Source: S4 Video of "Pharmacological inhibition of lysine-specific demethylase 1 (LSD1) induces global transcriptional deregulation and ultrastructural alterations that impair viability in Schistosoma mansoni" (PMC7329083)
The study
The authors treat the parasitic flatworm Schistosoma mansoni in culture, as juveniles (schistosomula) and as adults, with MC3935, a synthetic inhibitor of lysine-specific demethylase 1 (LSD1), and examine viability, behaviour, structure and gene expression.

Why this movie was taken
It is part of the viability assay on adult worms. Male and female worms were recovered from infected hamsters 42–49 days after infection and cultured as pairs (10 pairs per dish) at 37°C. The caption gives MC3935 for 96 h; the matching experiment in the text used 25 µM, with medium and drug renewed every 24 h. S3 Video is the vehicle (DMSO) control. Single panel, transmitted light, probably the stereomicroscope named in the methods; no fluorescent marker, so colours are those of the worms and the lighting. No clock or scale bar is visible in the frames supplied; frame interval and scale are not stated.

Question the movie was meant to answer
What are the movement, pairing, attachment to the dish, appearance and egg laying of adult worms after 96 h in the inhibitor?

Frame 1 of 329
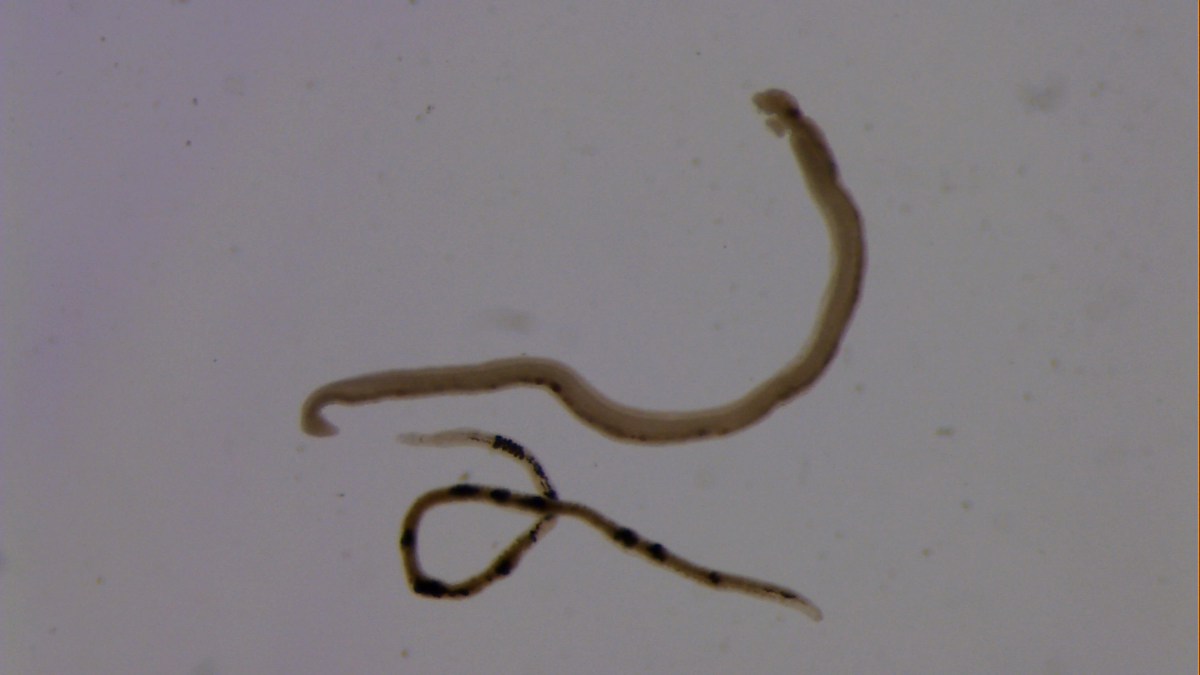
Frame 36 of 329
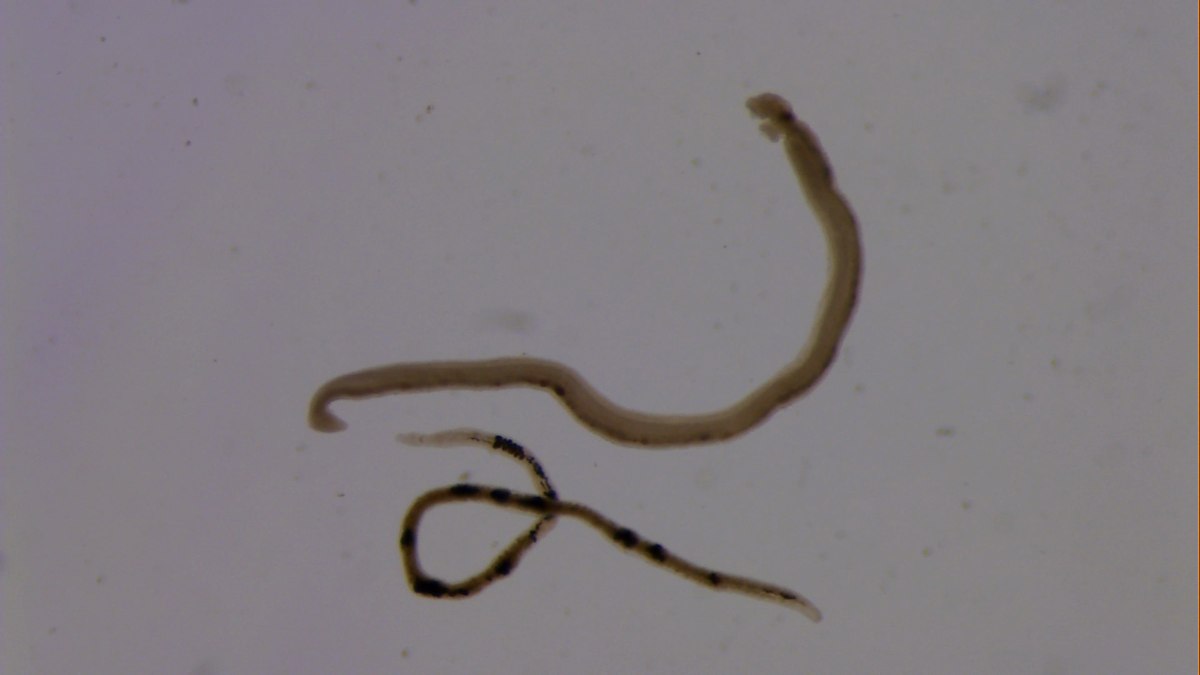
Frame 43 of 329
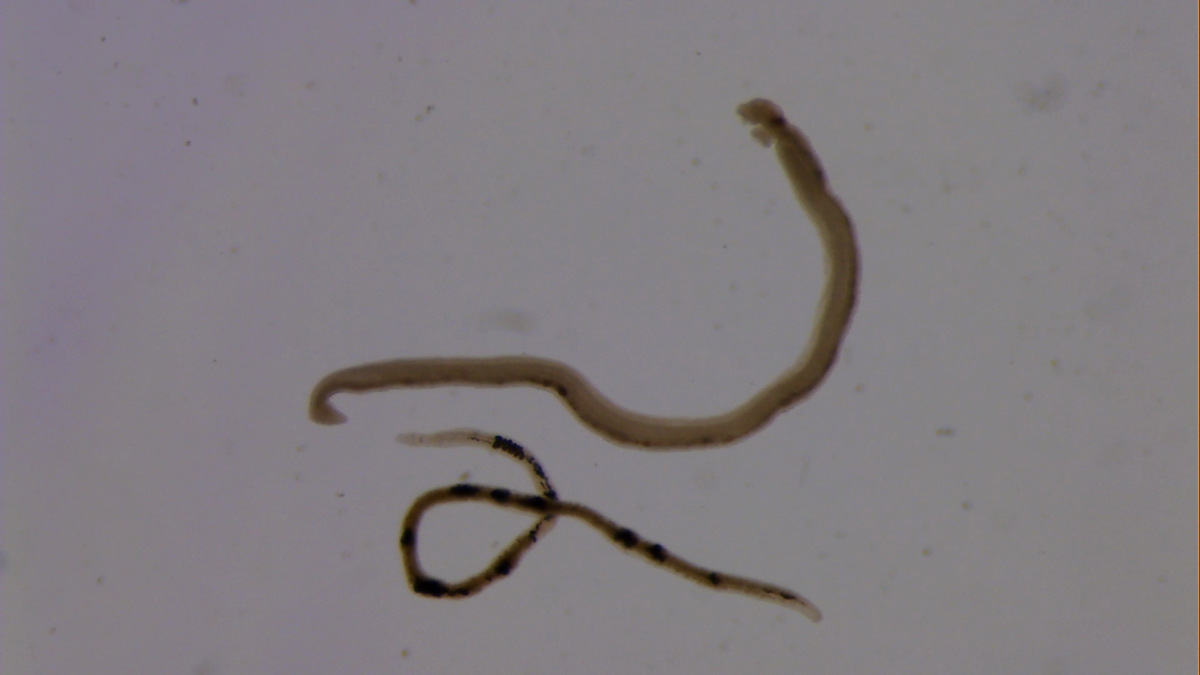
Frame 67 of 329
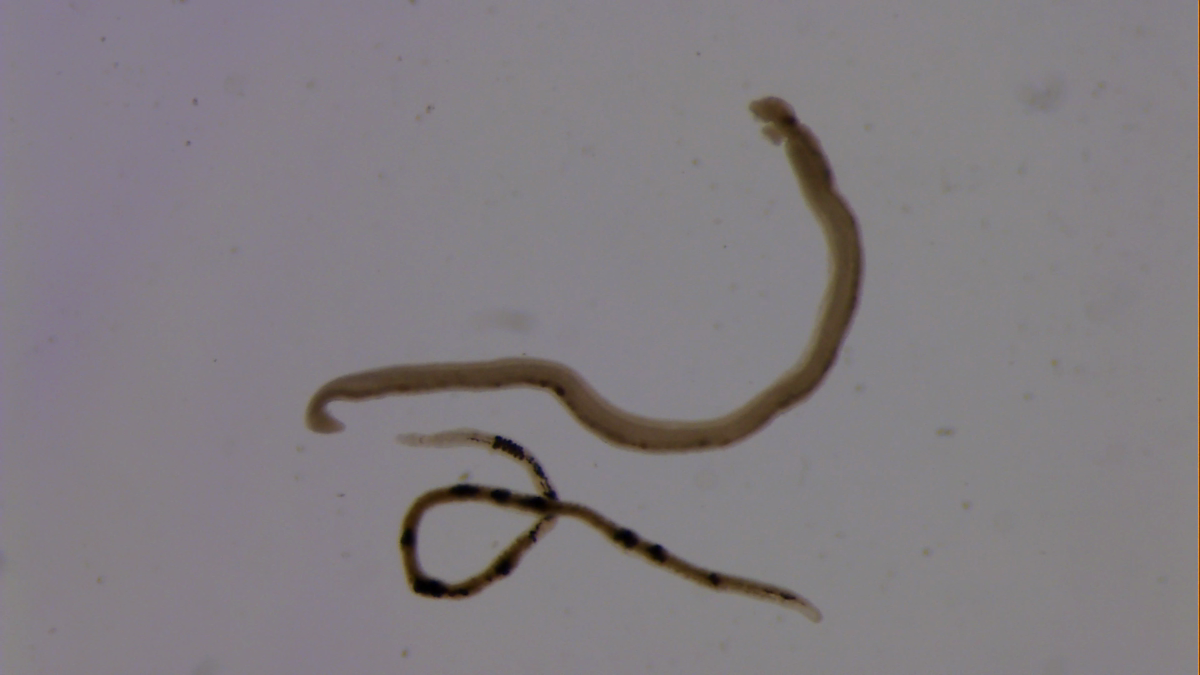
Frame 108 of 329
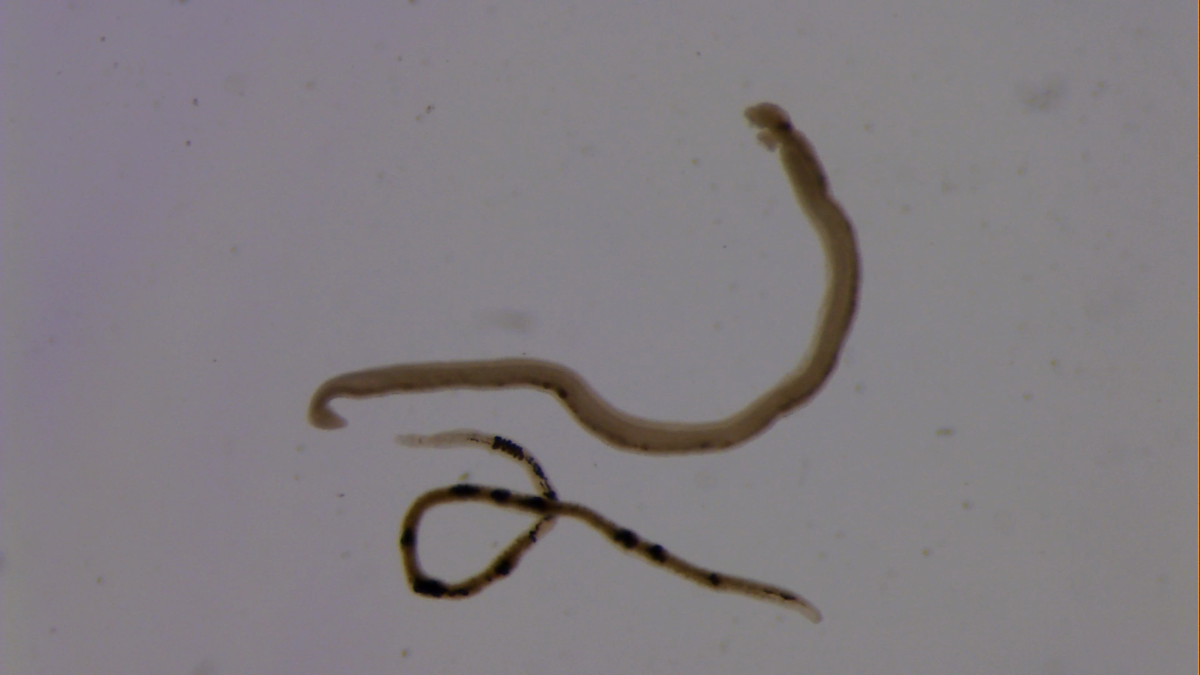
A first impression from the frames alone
Two separated bending sites share a slow rhythm across a nearly silent trunk. Frames show: the opening limits fall near frames 13, 86, 158, 225 and 296. They are about 70 frames apart and nearly in step at head and tail, while the mid-trunk keeps its shape and carries no visible wave. Known: schistosome locomotion normally uses body-wall waves and lengthening. Inference: the drug-treated male may keep a pacemaker or nerve-cord signal that reaches both ends but recruits muscle at only two sites. LSD1 inhibition would then remove wave propagation or recruitment rather than contractility itself. Small differences in turning time (head before tail near frames 189 and 240) argue against a rigid lever.

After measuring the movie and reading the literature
Treated worm flexes slowly, its front half recoils
In the one inhibitor-treated male blood fluke filmed, a zone behind mid-body flexes about every 70 frames and the front trunk swings back as mechanical recoil; recoil also gives about half of the head's swing before its one large flex, so a second synchronised bending site is not shown.

The claim needs tests this material cannot give: more treated males, resting control males, a clock, transection or serotonin. Everything below concerns one treated male and four and a half cycles.

The movie shows a male and a female Schistosoma mansoni, separated, after 96 h in the LSD1 inhibitor MC3935. The first reader saw the male bending at two distant places in a shared rhythm, with a silent trunk between, and proposed a surviving pacemaker signal reaching both ends.

The rhythm is real. The joint between mid-body and hind trunk opens five times and closes four times, by midline tracing and by independent patch tracking, at intervals of 61-76 frames. Debris at right and the female's loop stay still.

The antiphase swing of the front trunk is mechanical. A worm that is not held to the dish must counter-rotate when one part bends. A drag calculation with no net force or torque, given only the worm's shape changes, predicts the trunk's turning with a correlation of 0.99; time-shifted controls reach at most 0.16. Bending at the one hinge alone explains 82-91% of turning at 0.28-0.38 of body length. This agrees with the paper's scored loss of adherence.

The head is less clear. Hinge recoil explains 55-56% of forebody turning before frame 275, and 33-45% once one large flex near frame 299 is included. The remainder is bending at the forebody joint itself. Its turning times lie near the hinge's, which favours coupling, but coupling is not significant before frame 275 (p about 0.4) and reaches p=0.03 to 0.10 only with the large flex. A second site sharing the rhythm is therefore possible but not shown.

The trunk is not silent. Its joints bend by 1-2 degrees, far above the error on synthetic static worms and similar to a small injected wave. An 18-frame anterior lead hints at a weak wave, p=0.04 overall but 0.17 before frame 275.

The DMSO movie shows coiled, paired males; the one measured changes outline 7.5 times more. It offers no resting male, so attribution to LSD1, to wave propagation or to muscle recruitment is untested.

The paper reports very slow motility, unpairing and non-adherence, and muscle loss in juveniles, but no timing or regional analysis. Movement 'at the anterior and posterior regions only' is already a standard grade in related LSD1 work. What is left is a modest detail: the timing and recoil of residual movement in one worm.

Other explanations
1) Two sites driven by a shared pacemaker or nerve-cord signal, about 20%. For: near-zero lag and 8 of 8 forebody extremes near the hinge's; patch p=0.03 whole movie; 44-67% of forebody rotation left over after recoil. Against: p=0.38-0.39 before frame 275, only 32% of forebody joint power in the band.
2) Weakened normal body wave crossing the trunk, about 14%. For: trunk joints bend above the floor, about 18-frame anterior lead. Against: p=0.17 before frame 275, few cycles, small amplitude.
3) Stage movement, flow or video artefact, about 1%. Against: static debris and female loop, 15-frame compression spacing, female tips drifting one way only, 4-10 px.
4) The reader's argument that head-before-tail turning excludes a rigid lever. It does exclude a perfectly rigid one (forebody minima 180/199 and 251, hind extremes 190-194 and 262-263), but small forebody bends on top of recoil would give the same.

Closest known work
Nearest opened: PMC6288008, juveniles with putative SmLSD1 ligands scored 0-4, where 2 = 'movement at the anterior and posterior regions only'. Same: end-restricted movement is a standard grade of decline. Differs: juveniles, other compounds, no timing.
PMC10375057 (opened): same grade for juveniles under an LSD1 inhibitor structurally close to MC3935; adult motility also reduced. No kinematics in passages read.
PMC7329083 (source, opened): same worms and drug, very slow motility, no kinematics.
PMC3542114 (opened): adult body-bend angles over time, controls about 7 gross movements per minute; forskolin hyperactivity, whole-worm angles.
PMC3894222 (opened): serotonin receptor needed for motility; no bending sites in passages read.
PMC12818732 (opened): automated viability, head-tail distance; no curvature map in passages read.
PMC6881072 and PMC7459852 (opened): epigenetic inhibitors and motility scores; no regional timing found.
PMC2919380 (not opened; title and abstract opening): peptide-evoked contraction of schistosome muscle fibres.
Left as new: only the timing and recoil mechanics of residual movement in 1 male.

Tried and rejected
Two synchronous active bends: unproven after separating joint angles from segment rotation, surrogate tests and recoil prediction. My own earlier claim that recoil explains most of the head's swing: withdrawn, it explains 33-56% of forebody rotation. Passive drag on a floppy neck: r -0.32 with trunk angular velocity, inconclusive. Stage shake, currents, compression: rejected. DMSO curvature kymograph: not possible because of coiling; outline change and major axis used. Curvature kymograph alone: too coarse at the forked head.

